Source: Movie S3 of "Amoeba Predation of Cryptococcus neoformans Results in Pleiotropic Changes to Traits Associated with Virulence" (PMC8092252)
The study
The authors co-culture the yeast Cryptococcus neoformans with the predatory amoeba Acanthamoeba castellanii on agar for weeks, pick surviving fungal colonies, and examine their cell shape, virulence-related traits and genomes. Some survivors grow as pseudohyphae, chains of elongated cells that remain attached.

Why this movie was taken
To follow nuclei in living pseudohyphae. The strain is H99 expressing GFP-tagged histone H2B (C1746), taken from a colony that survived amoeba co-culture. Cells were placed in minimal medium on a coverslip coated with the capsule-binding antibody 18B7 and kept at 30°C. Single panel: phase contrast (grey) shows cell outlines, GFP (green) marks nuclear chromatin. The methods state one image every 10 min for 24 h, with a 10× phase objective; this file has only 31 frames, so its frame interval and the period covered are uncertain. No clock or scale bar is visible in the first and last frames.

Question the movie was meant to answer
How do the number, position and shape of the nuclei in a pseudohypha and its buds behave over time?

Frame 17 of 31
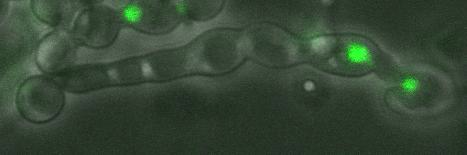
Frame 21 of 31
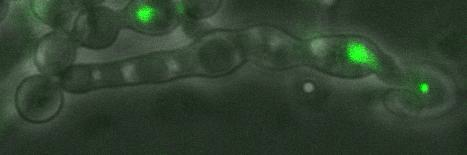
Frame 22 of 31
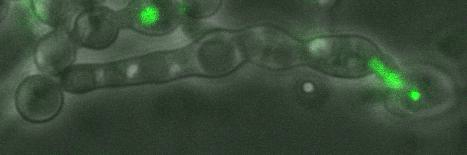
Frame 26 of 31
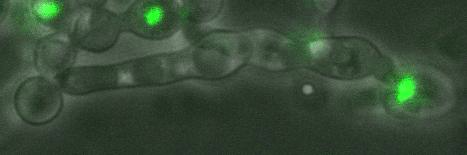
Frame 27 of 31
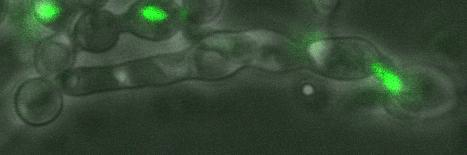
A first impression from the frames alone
One daughter nucleus shrinks to a point, then is no longer distinct, leaving haze. The bud's nucleus is comparable to its sister at frames 15-16, softens at 17, becomes a small intense point at 18-24, is barely visible at 25 and is not distinct from 26. When the other nucleus leaves the bud at 28, no compact chromatin remains, only faint haze. Degradation or dispersal of a surplus or damaged nucleus, a stalled mitosis with an open envelope, or absorption by the sister would each be a notable way to change nuclear number. Defocus is not excluded.

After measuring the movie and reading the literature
A bud's nucleus shrinks, then disappears beside its sister
In one of two cells seen dividing in this movie, the nucleus left in the bud shrank to a dot and vanished when its sister nucleus came back into the bud; the authors call this fusion, but the dot had already lost over half its signal and a faint green haze was left behind, so fusion is plausible rather than shown.

What cannot be tested comes first. No z-stack, envelope marker or DNA stain exists, and the event was seen in one cell, 1 of 2 divisions in the movie. Whether two nuclei fused is therefore not shown.

Cryptococcus normally sends its nucleus into the bud, divides it there and returns one daughter to the mother; its envelope opens briefly. The movie follows that plan at first. The nucleus enters the bud at frame 8, is compact at 11, appears as two bodies from 12, and one daughter is back in the mother by 17.

The daughter left in the bud then loses signal and size together: from 43k at frame 15 to 16k at 21, and from 0.68 to 0.20 of its sister. The sister and a neighbouring nucleus brighten between 16 and 20, so this is not bleaching. The spot narrows as it fades, unlike simple defocus. One correction to the first reader: it is already half its sister at 16.

At 22-25 the sister stretches back through the neck. The dot is weak at 25 and unresolved from 26. At 28-30 no dot remains in the bud; artificial dots at quarter strength, or blurred two- to three-fold, would have been detected. A strongly defocused nucleus is not excluded.

Where did the signal go? The total is unchanged within a few percent from 24 to 28, which disfavours rapid destruction. The sister gains only 7% between similar shapes, against 18% expected; normalised to the neighbour, the gain is anywhere from about 4% to 30%. That does not decide. Bud haze rises from near zero at 17-19 to 7-9.5 units at 28-30, with none outside. It is rough because of compression, but could hold much of the missing signal.

The second division speaks against a general rule. The upper cell divides at frames 10-12 and also leaves a small, dim daughter, but that spot stays to the end without shrinking. A small daughter is thus not in itself a sign of failure.

Fig. 10 shows the same frames and calls 580 min, matching frame 26, fusion; the text uses this one event as evidence for polyploidization. The disappearance is therefore published; the early loss and haze are not mentioned in the passages I read. Re-fusion of sister nuclei is known in drug-treated Candida.

Judgement: merger or carriage with the sister about 0.55, dispersal of a failed nucleus about 0.22, defocus about 0.15. The cause is unknown.

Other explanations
1. Dispersal or failed re-formation of the bud nucleus (open envelope, stalled or abnormal mitosis), no fusion: about 0.22. Untested: envelope marker. For: loss precedes contact; haze from f20; f10-11 condensation of the same nucleus looks similar (39.6k to 22.0k, compact, distal-bud median 14.5 to 17.5), as in semi-open mitosis. Against: the upper cell also has a small dim daughter, yet it is stable, so small size alone is no sign of failure; final loss coincides with sister's entry; haze is roughly measured; haze could be blur.
2. Degradation or nuclear autophagy: about 0.05. For: shrinkage. Against: no loss of total at f24-28. GFP can outlast chromatin, and no vacuole marker exists, so not excluded.
3. Defocus or moving out of plane, nucleus intact: about 0.15. For: one plane; haze confined to the bud could be a strongly blurred nucleus; the upper cell's dim spot shows that nuclei here can be out of focus. Against: width fell with signal; phase sharpness steady at 2.0-2.2; dots blurred to sigma 8-12 px would be seen.
4. Display scaling, compression or bleaching: about 0.03. Against: neighbour and sister do not dim at f16-20. These do limit the haze and gain measurements.

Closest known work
Nearest: PMC8092252 (source, opened): same event, read as nuclear fusion. Left as new: only the measurements (loss before contact, haze, stable daughter in the second cell) and the doubt they raise.
PMC3958355 (opened): Candida albicans in fluconazole; sister nuclei collapse back or re-fuse after mitosis, giving tetraploid nuclei. Same: re-fusion of daughters within connected cells. Differs: species, drug, spindle and nucleolar markers, many cells; no shrinking to a point in the passages read.
PMC5471349 (opened): C. neoformans in fluconazole; attached cells, premature mitosis, unequal chromatin. No re-fusion or shrinkage in the passages read.
PMC6392335 (opened): normal C. neoformans mitosis; nucleus moves into the daughter, envelope ruptures transiently, nuclear PCNA disperses. Explains f8-17 and makes leakage plausible; no late loss of a daughter nucleus in the passages read.
PMC8670703 (opened): ploidy rise in C. deneoformans proposed by endoreplication, without nuclear fusion.
PMC4767323 (opened): C. albicans filaments; no such event in the passages read.
PMC12584667 and nucleophagy papers: abstracts only.

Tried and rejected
Sister gain as proof of fusion: inconclusive, +7% raw and about +4% to +30% normalised depending on how the control is measured. Total-aperture conservation as a strict test: limited by background shifts at f13, f21, f25 and by haze. Repeat in a second cell: came out against a general rule; the upper cell's small daughter spot stays to f30-31. Sharp or moderately blurred dot left in the bud at f28-30: rejected by injection test. Global dimming: rejected by sister and neighbour. Duplicate frames: none, differences at least 4.4. Haze as scatter from the sister: weakened by f17-19, when the sister is also bright in the mother but haze is near zero; not fully excluded, since the sister is brighter and closer to the neck at f28-30. Movies S1 and S2: no nuclear label.

